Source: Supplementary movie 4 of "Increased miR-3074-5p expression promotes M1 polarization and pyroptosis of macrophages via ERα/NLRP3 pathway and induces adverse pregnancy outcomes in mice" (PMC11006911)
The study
The authors study the microRNA miR-3074-5p and its target, estrogen receptor alpha (ERα), in macrophages and in pregnancy, using mice, cultured human cells and patient tissue.

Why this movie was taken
It tests whether medium from treated macrophages affects trophoblasts. A spheroid of human trophoblast cells (HTR-8/SVneo, expressing EGFP, green) sits on hormone-treated (decidualized) human endometrial stromal cells (T-HESC, membrane dye PKH26, red). After 6 h of co-culture, conditioned medium from human THP1-derived macrophages was added to 50% and live confocal imaging ran for 10 h, described as one image per hour; the file has 15 frames, so its exact timing is unsure. The macrophages had received control RNA, miR-3074-5p mimics, ERα siRNA or LPS. The caption does not say which this is; from the order in the text it is probably LPS (200 ng/ml, 24 h). Single panel, 3D view in a white outline box; no clock or scale bar visible.

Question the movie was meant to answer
Does the area occupied by the green trophoblast cells on the red stromal cells change over time in this medium, and if so how?

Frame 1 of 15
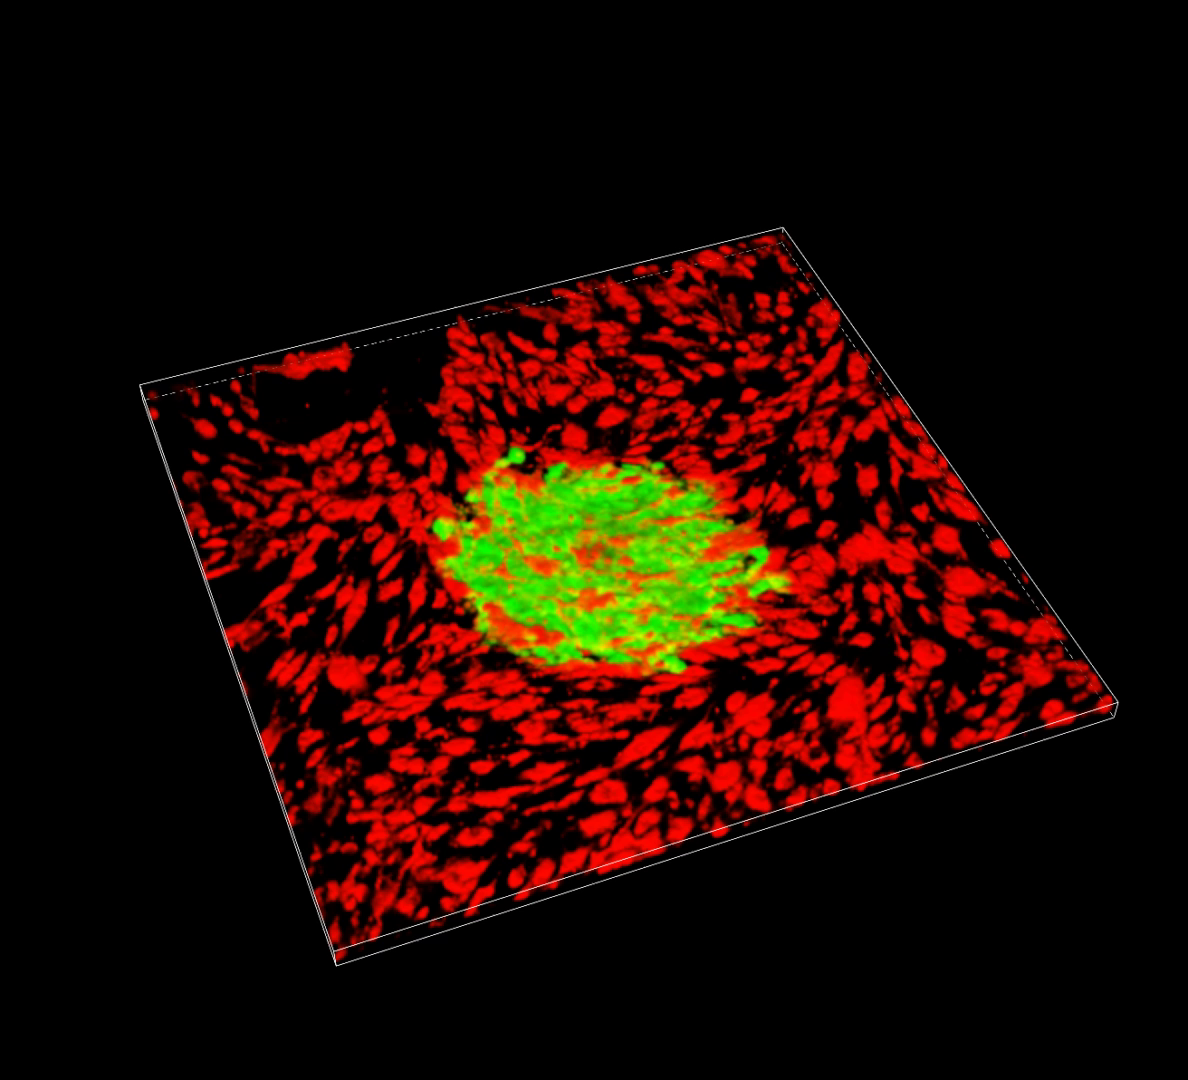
This co-culture models the early maternal-fetal interface. The EGFP-expressing HTR-8/SVneo cells stand in for invasive extravillous trophoblasts, and the PKH26-labelled T-HESC layer for the decidua. In such models, trophoblasts adhere to stroma and matrix, loosen from one another, degrade matrix and crawl outward, while decidual cells move aside or resist. Decidual macrophages tune this balance through secreted factors. The medium here probably comes from LPS-activated macrophages, which in other work release TNF, IL-1β and IL-6. These can restrain or promote trophoblast movement depending on dose and context, and carried-over LPS could also act directly. The area held by EGFP cells reports net spreading, not invasion depth.

After the 6 h of co-culture, the spheroid appears to have attached and begun to flatten, since its cells form one compact, roughly oval island. PKH26-positive stroma shows between the trophoblasts, so the two populations probably already interleave, though overlap in depth or dye transfer could also contribute. A few trophoblasts protrude from the ragged margin, but none has clearly dispersed into the surrounding stroma. The stromal cells range from spindle-shaped to broader and rounder, in a patchy layer with one large gap away from the spheroid. This is the baseline; no medium effect can be judged yet.

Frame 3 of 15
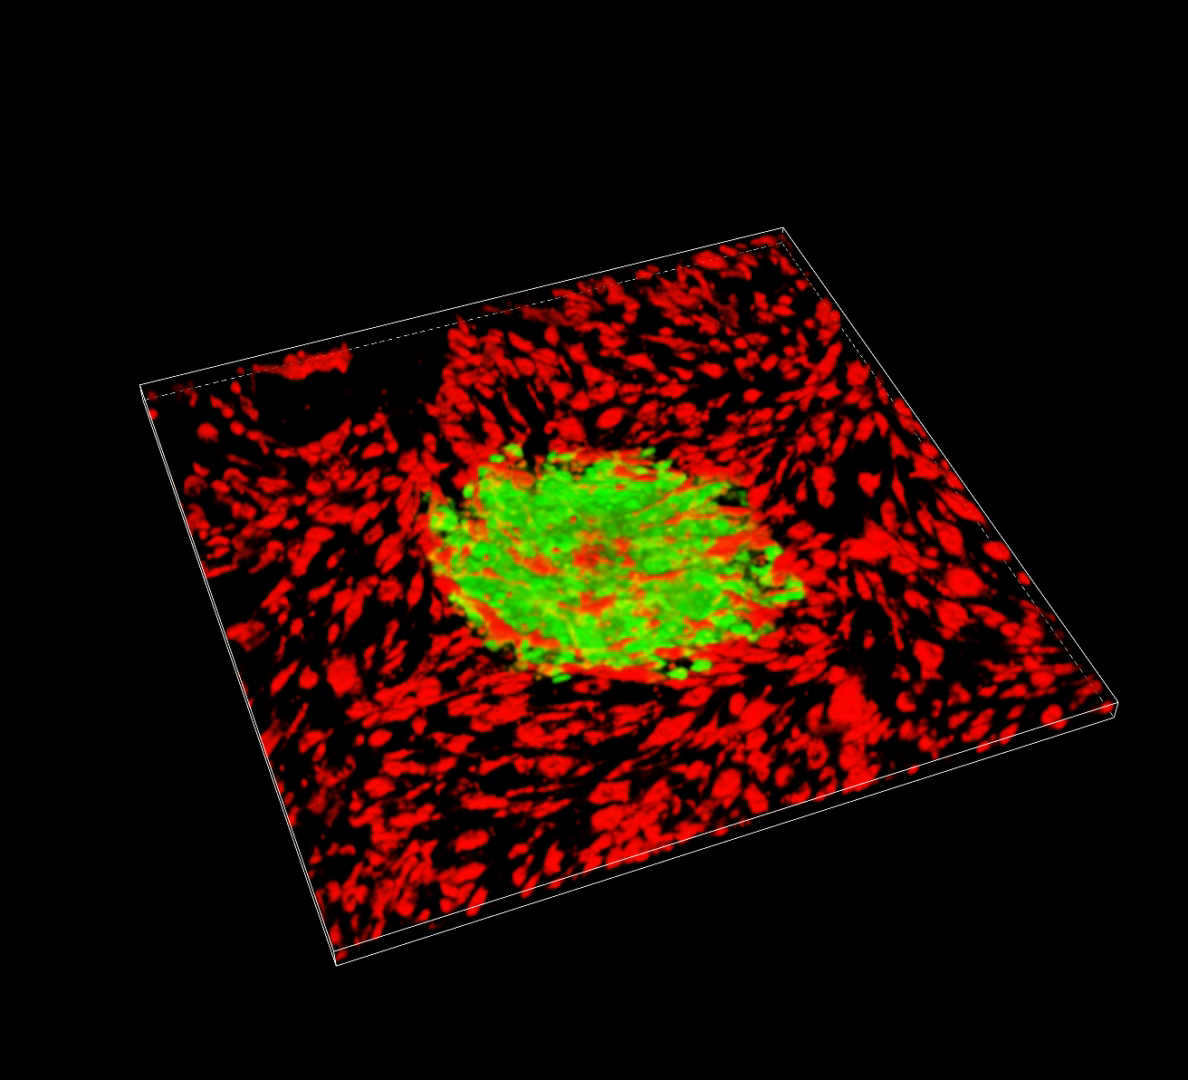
The trophoblast island is spreading slowly, mostly as a cohesive sheet. Its margin has advanced by less than about one cell width on most sides, with small steps in the same direction across the interval, so this is probably real movement rather than flicker. EGFP also looks dimmer and more even near the island's centre while staying bright at the rim, which fits cells flattening outward from the former spheroid, although uneven bleaching or focus could contribute.

At the rim, several trophoblasts now sit as small, rounded, partly separate cells with dark gaps between them. They are probably loosening cell–cell contacts as they pull on stroma or matrix, but rounding from stress or early death could look similar. The neighbouring stromal cells shift and change shape, and spaces open between some of them beside the island, so the trophoblasts may be pushing them aside, or the stroma may be moving on its own. Without the control medium, this early spreading cannot be credited to macrophage factors.

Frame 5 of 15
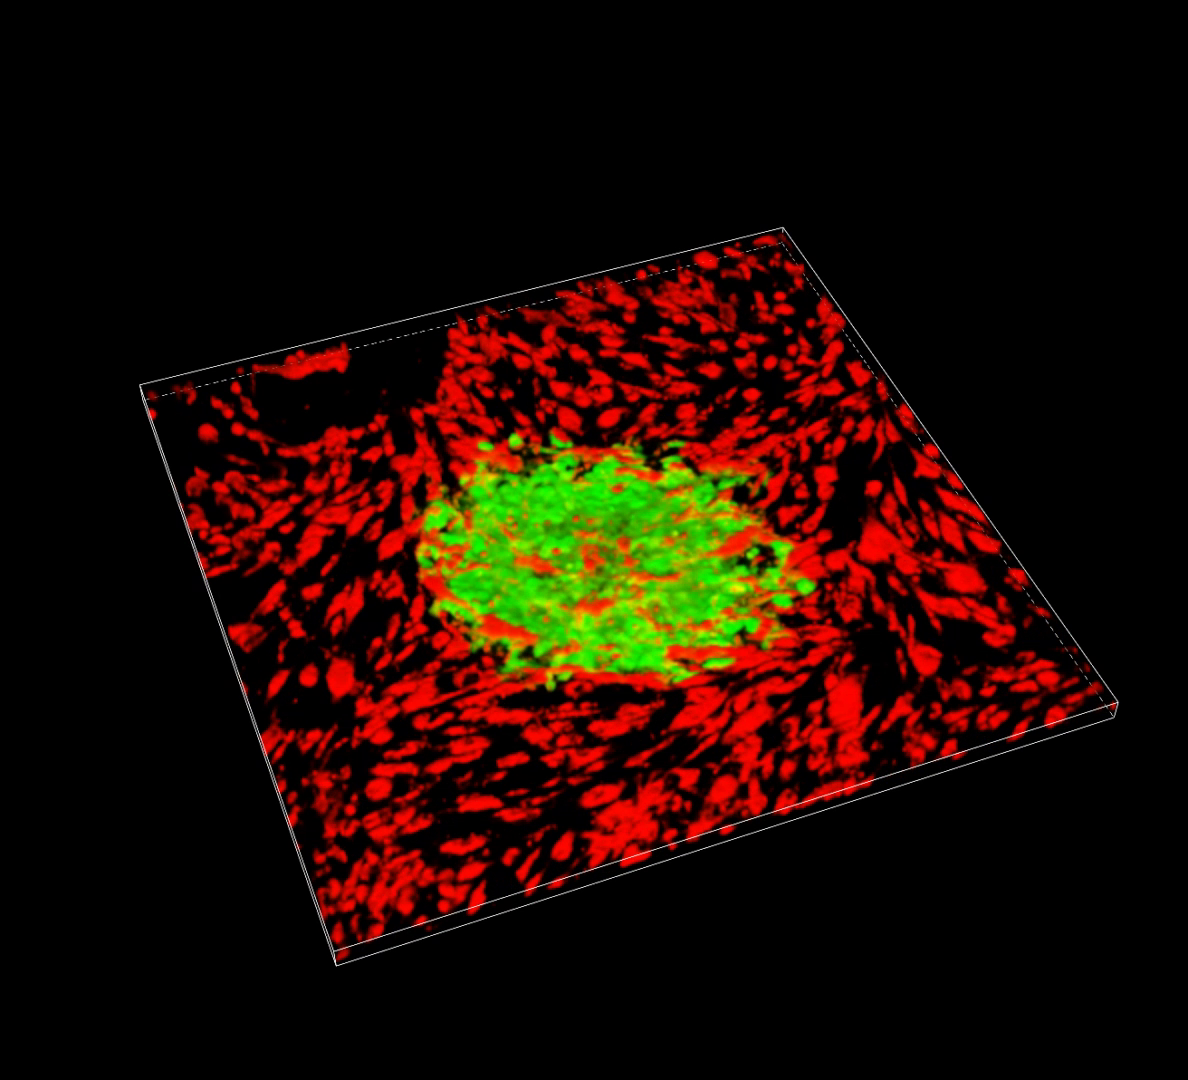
The trophoblast island keeps creeping outward at about the same slow pace, gaining less than a cell width on each side and roughly a tenth more covered area, while its core stays cohesive. Its rim is loosening further: more EGFP-positive cells sit rounded and partly separated, and the dark gaps among them have widened around much of the margin. These cells have stayed bright and moved slightly outward, which favours weakened cell–cell adhesion with slow migration over outright death, although a few small EGFP- and PKH26-positive bodies in the gaps could be fragments or blebs.

The stroma begins to reorganise around the island. T-HESC cells beside it line up into streams, some running along its edge, while open spaces between them lengthen and partly join. This ordering strengthens mainly within a few cell widths of the island, and stroma there has started to drift slowly outward, while more distant cells hardly move. That pattern fits displacement by the spreading trophoblasts, but contractile stromal cells pulling on one another and on shared matrix could also align and open gaps; decidual cells are themselves motile (PMC3549986). The movie cannot separate the two. No trophoblast has yet moved far into these spaces.

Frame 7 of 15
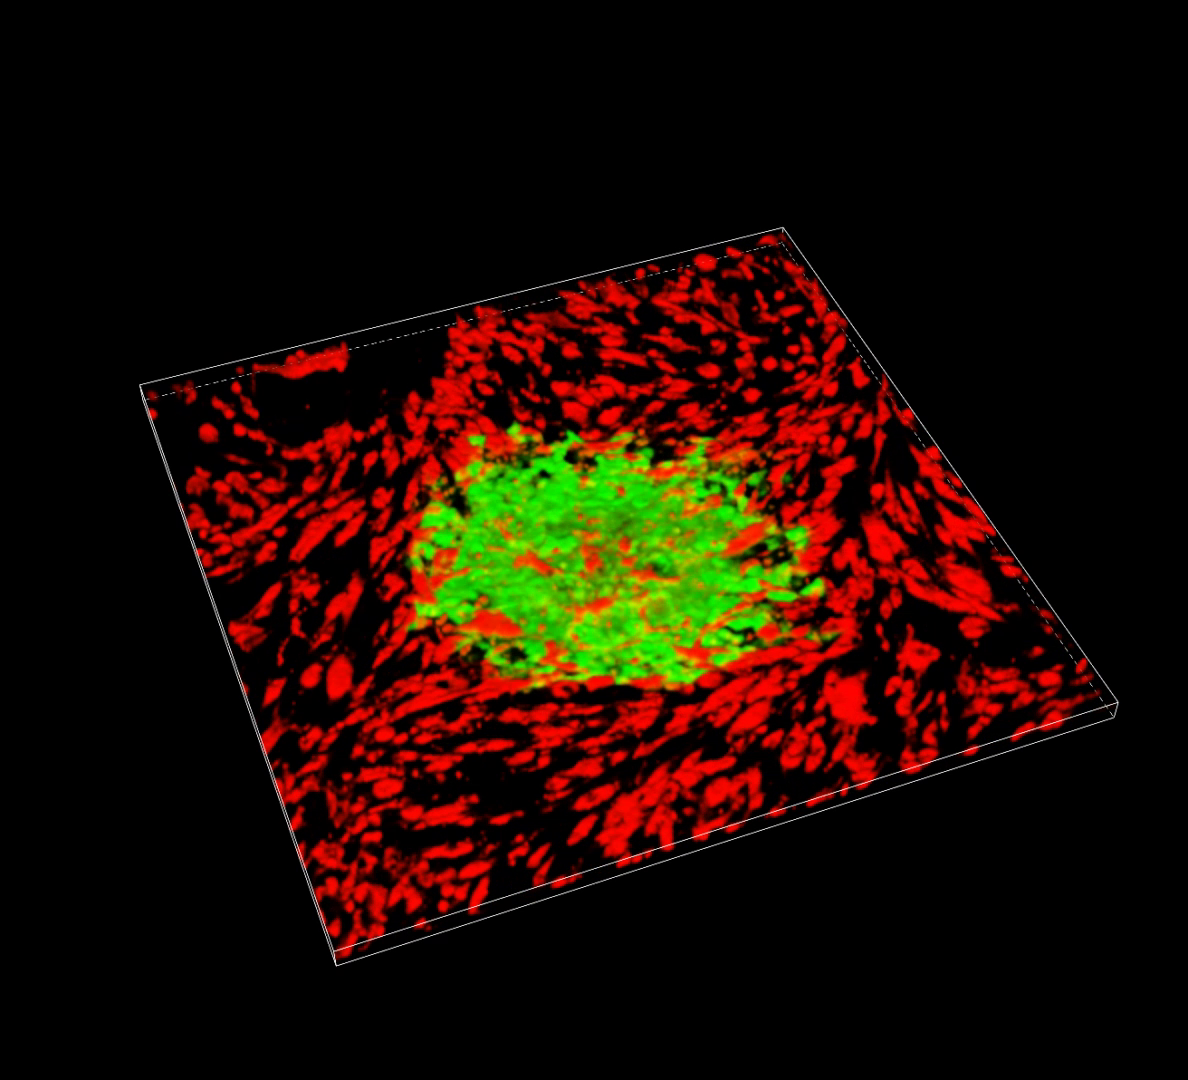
The trophoblast island keeps spreading at the same pace, now by two routes at once: its cohesive part advances and its edge loosens. The leading cells move outward by no more than about a cell width, most on the far side and the side facing the sparser stroma. Dark gaps behind them now occur around much of the rim. The area the cells cover still grows by about a tenth, nearly as fast as the outline, so loosening has not replaced real gain of ground.

On the side facing the sparser stroma, rim trophoblasts that were round and bright have become elongated or angular. This favours adhesion and crawling over a rounding death response in those cells. A few dimmer EGFP-positive cells lie among the stromal cells just beyond the edge, perhaps using the aligned stroma as a track. Small EGFP- and PKH26-positive bodies in the gaps could be retraction remnants, vesicles or fragments of dying cells.

T-HESC cells near the island now drift outward more clearly, so stroma gives way as the trophoblasts advance. Along the near edge they instead stay packed in lengthened streams, where they may act as a barrier. The open spaces farther out persist, largely uncolonised by trophoblasts.

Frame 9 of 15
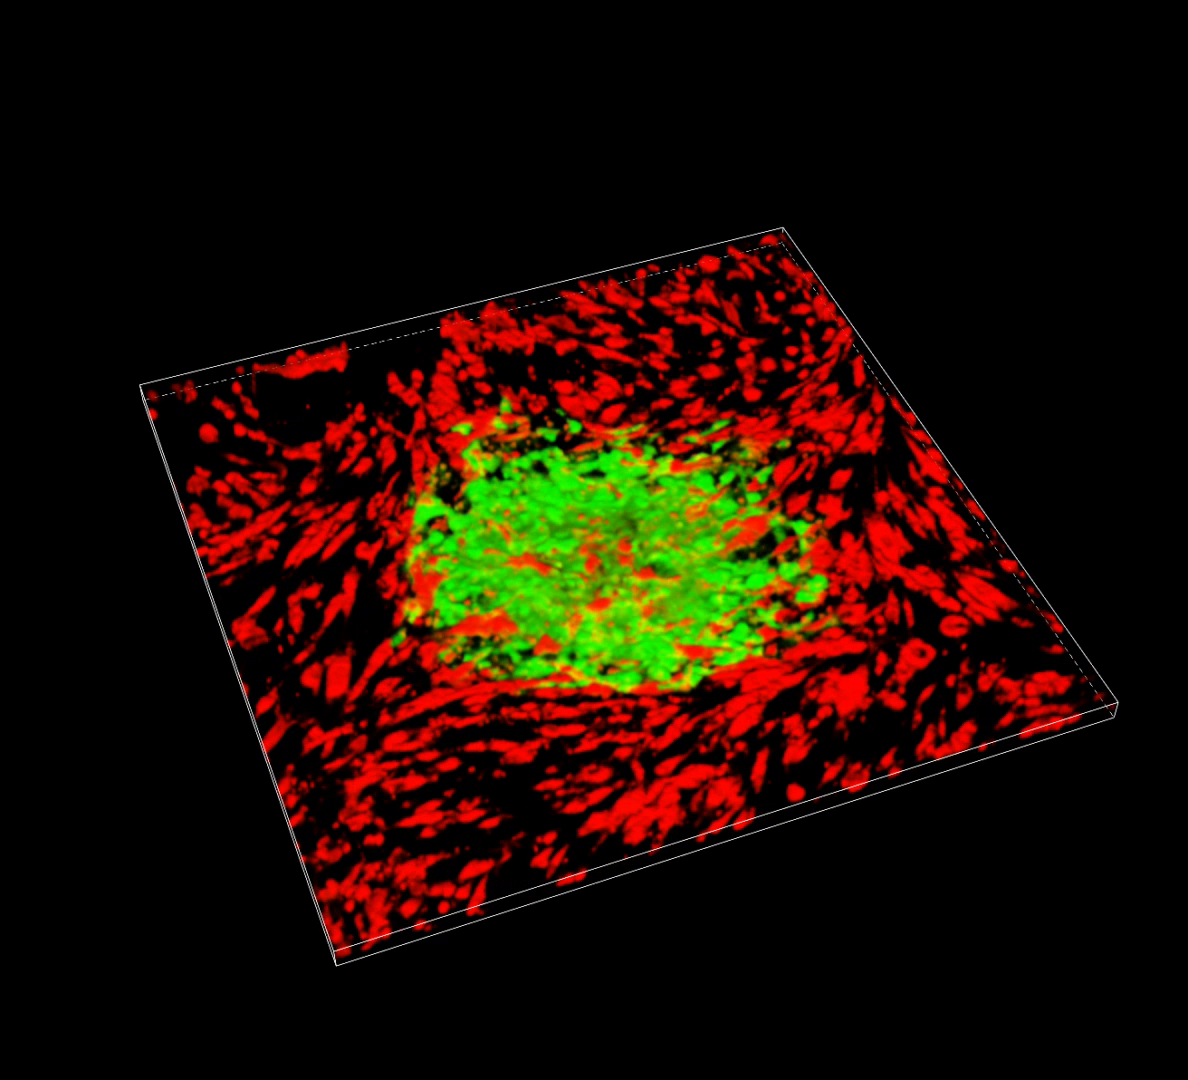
The trophoblasts break out on the far side while the rest of the island keeps spreading. There the front moves outward by more than a cell width, its largest step so far, as leading EGFP-positive cells travel about one and a half to two cell widths over the surrounding stroma. They leave a loosened zone behind them, with dark gaps, stromal cells and small EGFP- and PKH26-positive bodies between separated trophoblasts. The outline therefore now grows faster than the covered area, although covered area still rises by nearly a tenth. One small EGFP-positive cell also detaches at the near corner.

The stroma responds unevenly. On the far side T-HESC cells move outward ahead of the trophoblasts, either pushed by them or leading the way; along the near edge the packed stream hardly moves outward and the front gains least. Yielding stroma and trophoblast advance thus go together, without showing which drives which.

On the side facing the sparser stroma, rim trophoblasts change shape and partners while edging outward, and PKH26-positive cells occupy part of a gap there, so stroma is mixing into the loosened rim. Some cell loss remains possible, but no cell can clearly be followed through death. The role of the macrophage medium cannot be separated here from ordinary spheroid spreading.

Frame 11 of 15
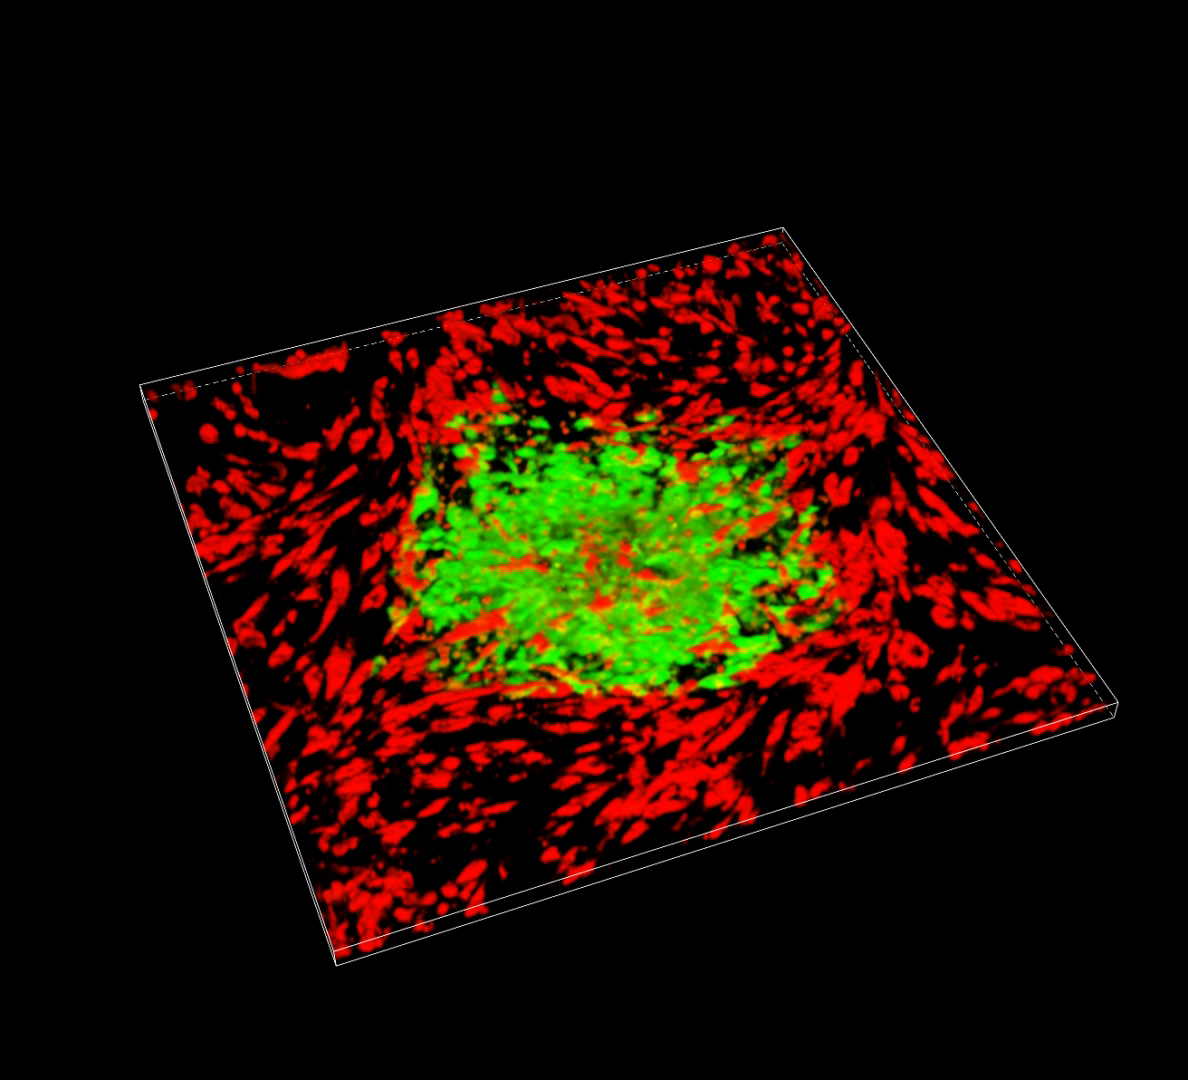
The trophoblasts keep gaining ground, a little more slowly than before, while their rim loosens and mixes further with stroma. Covered area rises by about six per cent, and the front advances clearly on the side facing the sparser stroma, by about a cell width, but less elsewhere. On the far side, the leading EGFP-positive cells creep on by up to about a cell width, while the dark gap between them and the core persists. At the near corner, the small detached trophoblast moves about two cell widths among T-HESC cells, so at least one cell migrates directionally on its own.

On the side facing the sparser stroma, rim trophoblasts have become smaller or thinner in outline, with stromal cells and a growing number of small EGFP- and PKH26-positive bodies between them. Continued crawling with poor cell–cell adhesion fits this, but shrinkage or fragmentation of some cells is now harder to dismiss.

Just outside this rim, T-HESC cells stay bunched while the spaces beyond them widen. Stroma close to the island is moving outward and more distant stroma is not, so the advancing trophoblasts may be compacting the cells between; contractile stroma drawing itself into clusters would look similar. Trophoblasts do not enter these wider spaces, which the bunched cells separate from the front.

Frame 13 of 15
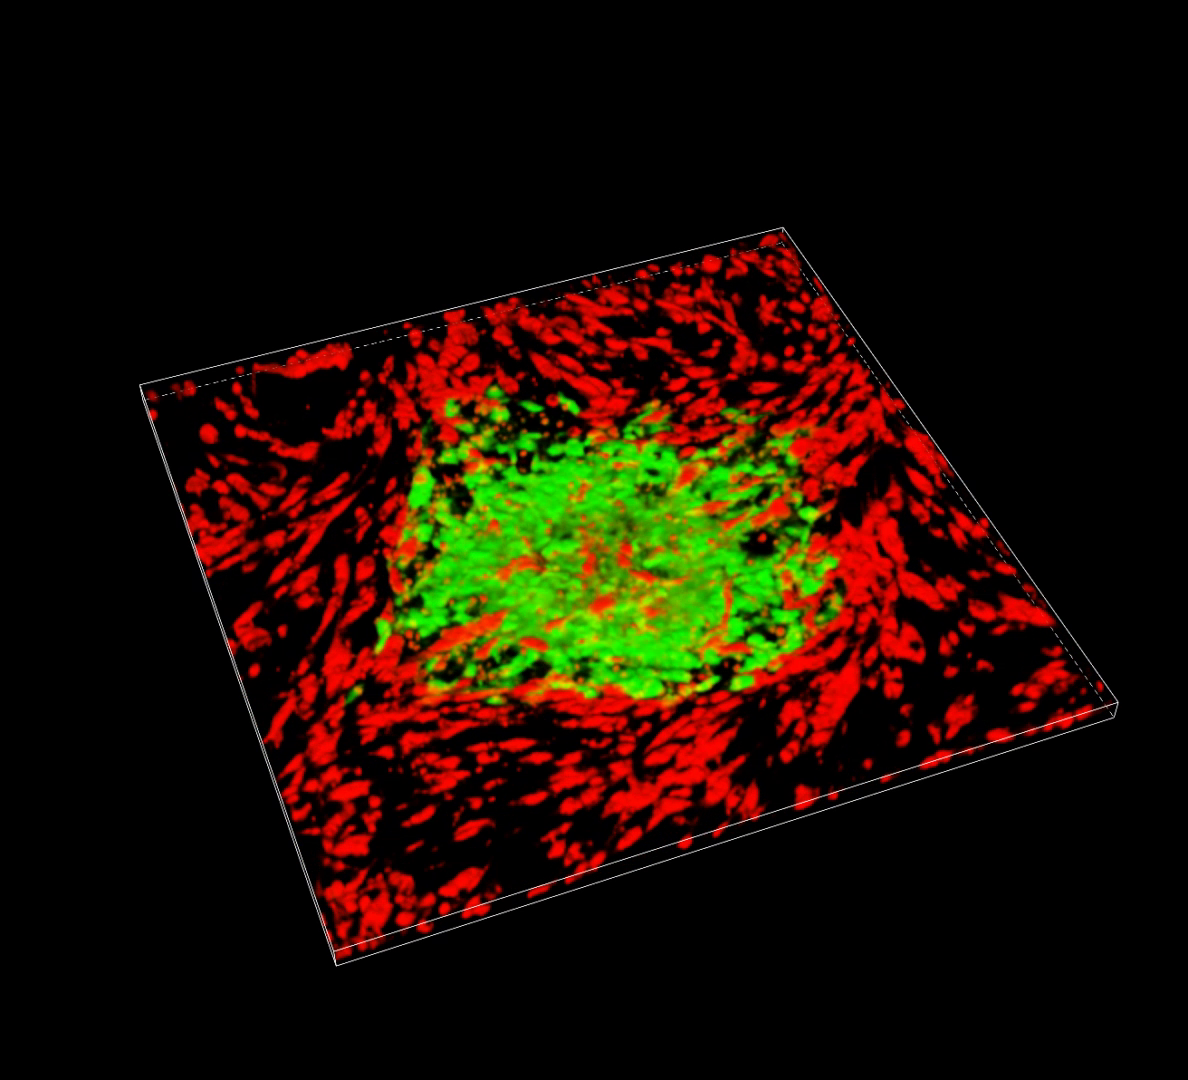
Trophoblasts now crawl outward individually at several places, and the area they cover grows again by about a tenth. At the near corner, two EGFP-positive cells beyond the rim keep moving away from it. The outer one covers two to three cell widths, mostly in the first half of the interval, and the nearer one lengthens. They move among aligned T-HESC cells, which may guide them by contact or shared matrix. On the far side, detached trophoblasts advance by one to two cell widths, one of them along the edge of an open stromal space, and more EGFP-positive cells follow into the zone behind them.

That zone also collects small EGFP- and PKH26-positive bodies, and gaps elsewhere in the rim enlarge. Detachment and retraction explain the gaps, but death of some rim cells may contribute if these bodies are fragments. Outline and covered area rise by similar proportions, so the loosened rim is being populated about as fast as it extends. The stroma close to the island continues to shift outward, most on the far side. Along the near edge T-HESC cells remain tightly aligned, sliding along the margin more than away from it, and the front there gains only a fraction of a cell width.

